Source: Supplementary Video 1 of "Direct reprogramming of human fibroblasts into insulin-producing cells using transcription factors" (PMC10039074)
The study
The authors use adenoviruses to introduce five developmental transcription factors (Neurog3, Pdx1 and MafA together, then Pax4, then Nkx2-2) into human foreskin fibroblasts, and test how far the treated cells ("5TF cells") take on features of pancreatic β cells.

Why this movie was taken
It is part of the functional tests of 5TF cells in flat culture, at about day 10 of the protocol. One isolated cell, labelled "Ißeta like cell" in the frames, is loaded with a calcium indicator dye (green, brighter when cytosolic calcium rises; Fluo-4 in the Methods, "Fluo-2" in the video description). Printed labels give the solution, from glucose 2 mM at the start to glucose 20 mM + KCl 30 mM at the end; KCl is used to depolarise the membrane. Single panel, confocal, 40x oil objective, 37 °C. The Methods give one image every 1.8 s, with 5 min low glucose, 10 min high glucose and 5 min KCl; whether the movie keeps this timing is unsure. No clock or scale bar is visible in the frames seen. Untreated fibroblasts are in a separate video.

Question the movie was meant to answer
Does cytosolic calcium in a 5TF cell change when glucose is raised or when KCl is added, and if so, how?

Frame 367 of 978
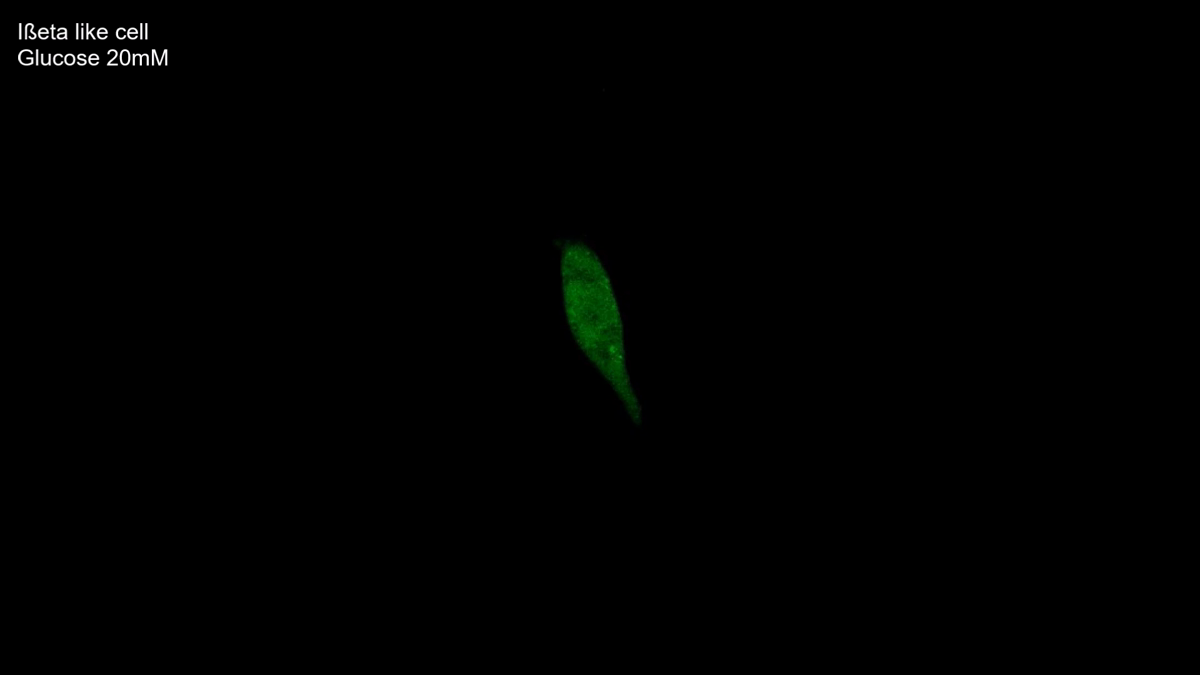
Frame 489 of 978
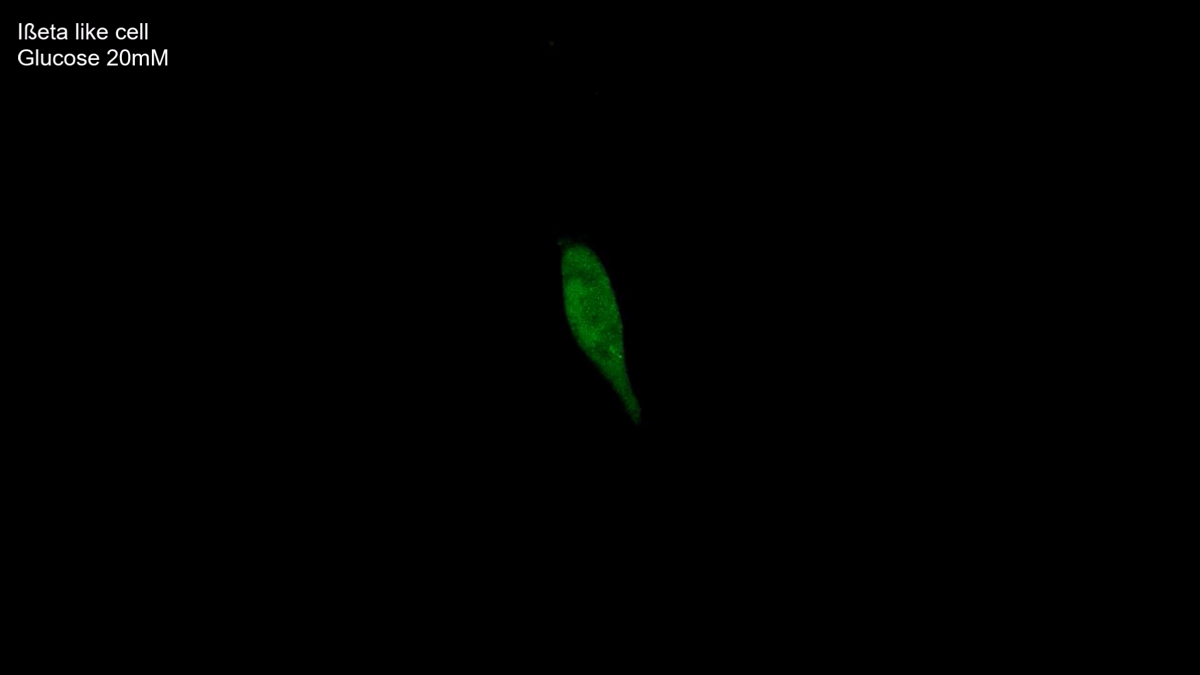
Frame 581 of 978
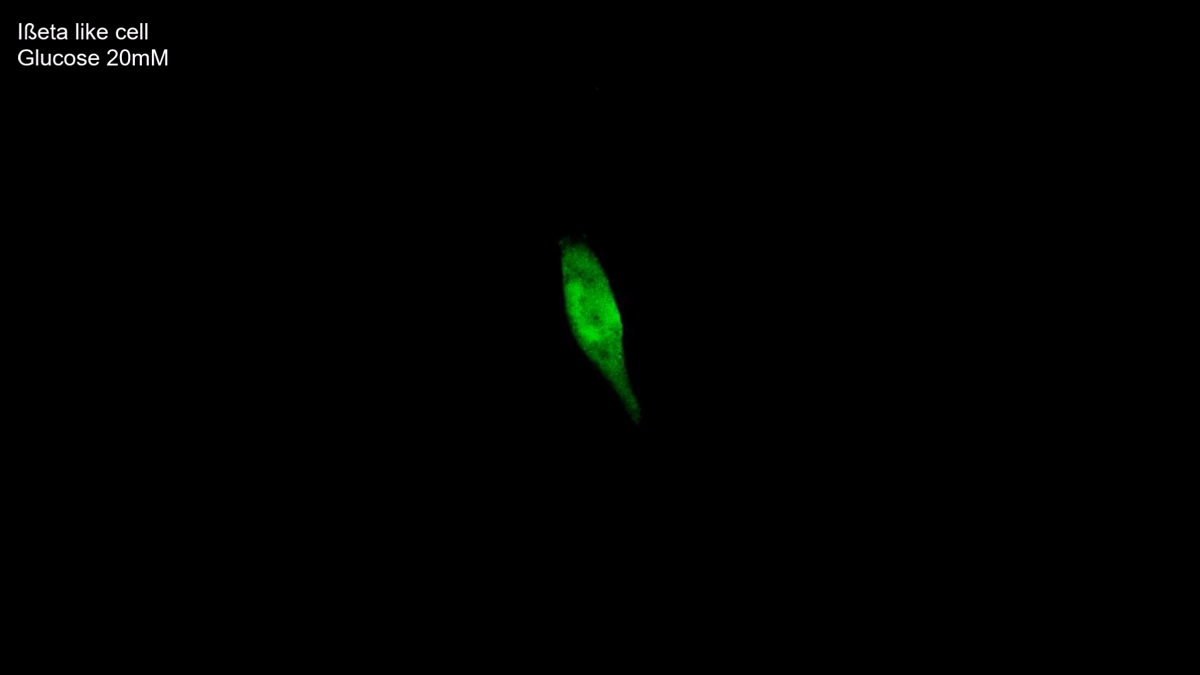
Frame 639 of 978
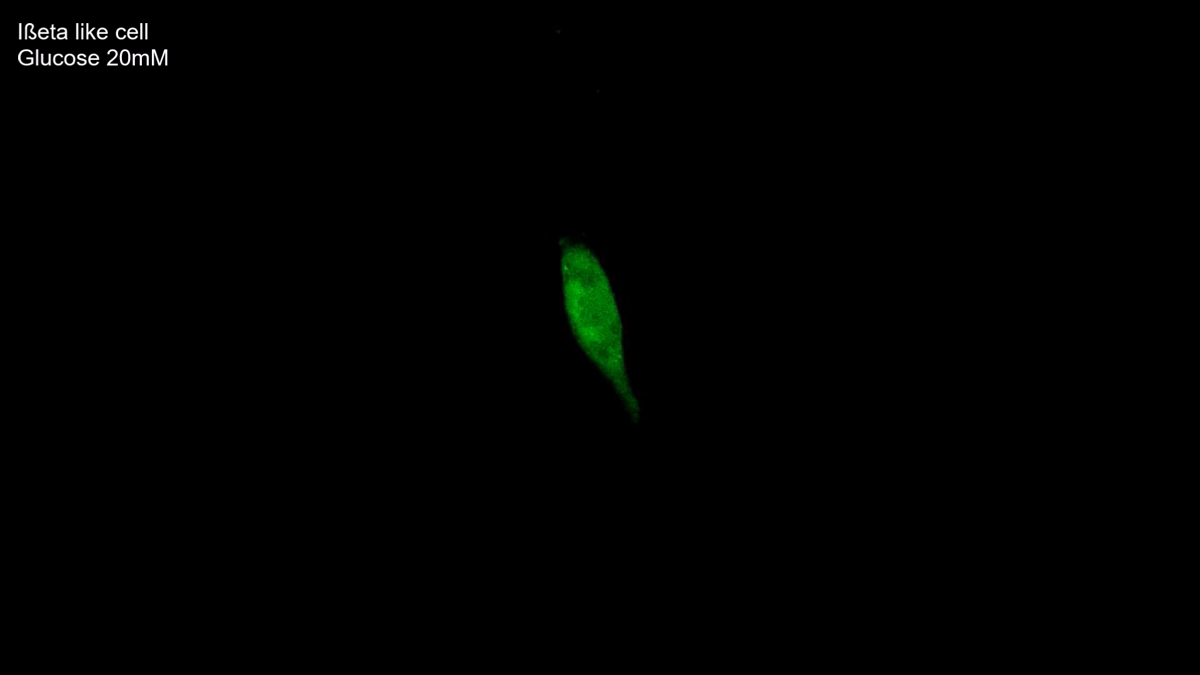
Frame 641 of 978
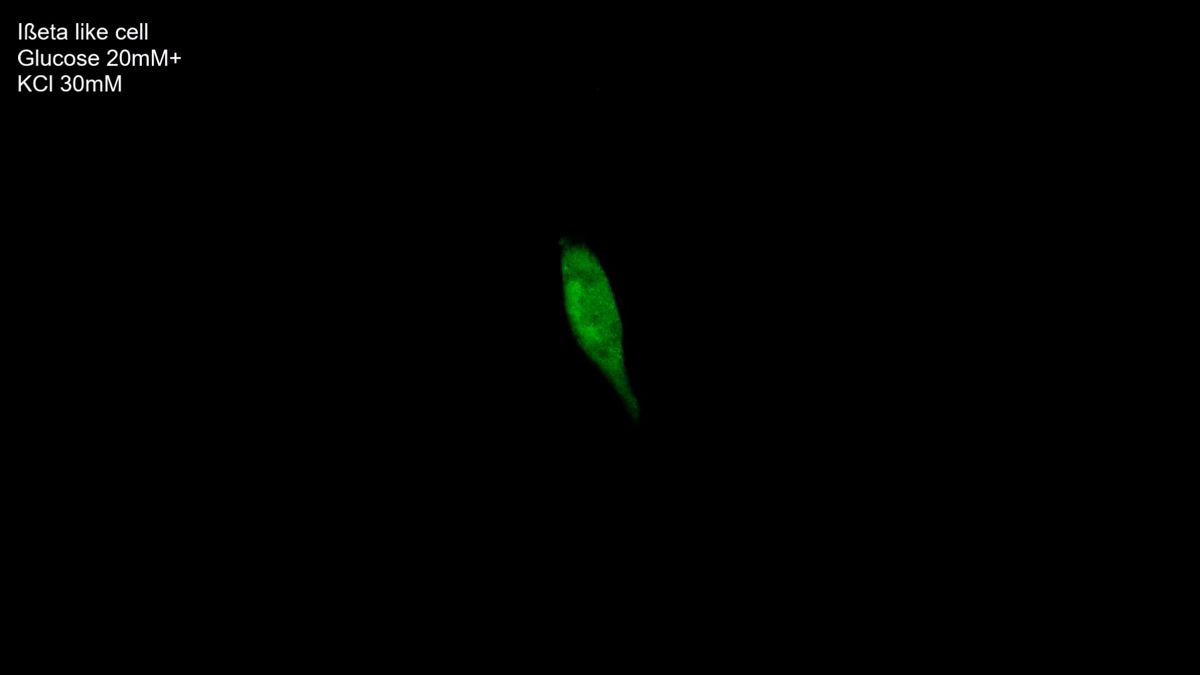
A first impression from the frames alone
The first KCl-phase spike falls roughly on the glucose-phase rhythm; acceleration comes only afterwards. Seen (notes): broad rises peak near 305, about 445-467, 591 and 719, giving peak intervals of roughly 150, 135 and 130 frames. The KCl label appears near 640, between the third and fourth, with no visible response then. The next peaks come at about 779 and 829, after only 60 and 50 frames, and later rises are closer still. Inference: the spike at 716 may be the next beat of a slow oscillator already running in glucose, not a 90 s late reply to potassium. If so, KCl did not trigger it, but something afterwards (late potassium, stronger calcium entry or a fuller store) sped the oscillator up. This is an alternative to a simple delayed depolarisation response. Weak points: only three intervals, a focus shift that blurs the third rise, and an unproved movie clock.

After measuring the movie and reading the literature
First potassium-phase calcium spike: on beat, but steeper
In one reprogrammed cell the first calcium spike after the potassium label came about when three slow rises in high glucose would have predicted, but it was already steeper than all three, so this single cell cannot show whether potassium caused it.

What would decide this cannot be done here: the movie holds one 5TF cell, with no membrane potential, no tracer for potassium arrival and no control kept in 20 mM glucose. Cause is therefore untested, and everything below concerns one cell.

The first reader's timing is right. In 20 mM glucose the cell brightens from 275, 441 and 579; under the KCl label it spikes from 715, 771 and 819. Onset intervals are 166, 138 and 138 frames, then 54 and 48. The label comes at 641 and no rise follows for about 75 frames.

But the rhythm is thin. Glucose alone gives two intervals, which predict almost nothing, and a spike placed at random after KCl would land as close in 6-27% of draws. A transient at frame 47, in 2 mM glucose, shows that the cell was active before glucose rose. The third rise sits on a step that came with a focus or shape jump at 525-531; if that step is calcium, the regularity disappears.

The 715 spike is steeper than all three glucose rises in the whole cell and in five of seven other regions. In four ways of measuring, it starts 2-8 px from the 771 spike and 30-45 px from two of the three glucose rises. This suggests that potassium may already be acting in this spike, with only the shorter intervals coming afterwards.

That split is not clean. The first glucose rise also starts nearby (15-19 px). Two regions do not show the steeper slope. Only two of the four later KCl-phase rises are as steep, and none is as narrow. The transient in 2 mM glucose was itself narrow and fairly steep, so a sharp spike does not require potassium. Latency also favours the first reader: four of four plotted 5TF cells rise within about 15 s of KCl and six of six MIN6 cells soon after it, against about 91 s here on the control movie's clock, or 135 s by the Methods. The label itself may be misplaced; drift and debris gave no marker.

I hold a late potassium effect at 50%, a hybrid at 20%, and an unaffected next beat at 20%. The verdict on the interpretation is 'cannot tell'.

In the fibroblast movie 0 of 14 cell regions shows a spike train; steep steps fall only at image jolts. The paper analyses neither rhythm nor latency. The nearest paper opened reports spontaneous oscillation and a KCl response in human stromal cells; only the timing across the KCl label in one reprogrammed cell remains as new.

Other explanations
1. Pure next beat, not triggered by KCl (about 20%). For: 138 then 138 frames; the long latency compared with 4 of 4 plotted cells; sharp events also occur without KCl (frame 47). Against: steeper than 3 of 3 glucose rises; only two glucose intervals; regularity fails if the 527 step or the 2 mM event counts.
2. Hybrid, timing inherited from the glucose phase and shape changed by KCl (about 20%). Fits timing and slope; cannot be told from the committed view in one cell.
3. Label not at solution arrival (a warning that modifies all the others). 978 frames x 1.21 s = 19.8 min equals the Methods' 5+10+5 min, which would put KCl near frame 740; but the clock is borrowed and segment lengths vary. In the control movie a jolt coincides with the KCl label at 913. In the main movie no jolt was seen at 640; the clear one is at 525-531.
4. Gradual run-up of one cell with time or light rather than KCl (about 8%). No time-matched control.
5. Focus artefact for the 717 spike (about 2%). A slow drift cycle of about 83 frames exists, but the spike starts locally and fills the cell within 4 frames. Focus does compromise 525-577.

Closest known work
Nearest opened: PMC12533209 (passages): human marrow stromal cells, Fluo-4, spontaneous calcium oscillations and a calcium rise to KCl 65 mM. Same: mesenchymal human cells that oscillate spontaneously and respond to KCl. Differs: not reprogrammed; no interval or phase analysis across KCl in the passages read. What is left as new is only the within-cell timing across the KCl label, in one 5TF cell.
PMC12341962 (opened, passages): HEK293 calcium oscillations; spike shape can change within one trace and influx sustains oscillation. Differs: carbachol driven, no depolarisation.
PMC5671755 (opened, passages): spontaneous transients of varied frequency and size in human midbrain stem cells. Differs: no KCl phase test seen.
PMC3855743 (abstract only): membrane potential and calcium oscillations in beta cells in tissue slices. Differs: coupled primary cells.
Nine searches of titles and abstracts found no report of the exact claim; weak evidence.

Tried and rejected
First crop missed the cell, redone. No repeated frames in the decoded set. Debris as a tracer of solution arrival: specks come and go with no sharp step at 640 or 715, uninformative. Event metrics failed on an even frame index, redone. A clean 'KCl-type versus glucose-type' split of spikes was tested across eight regions and four site measures and does NOT hold fully, so it was narrowed and its probability lowered from 60 to 50%. Regularity against a Poisson process: P about 0.01, or 0.03-0.08 with a refractory time, and only when the 527 step and 2 mM event are left out. Focus drift as cause of the spike: rejected from local start and spread. Fibroblast block test failed once on array size, redone.

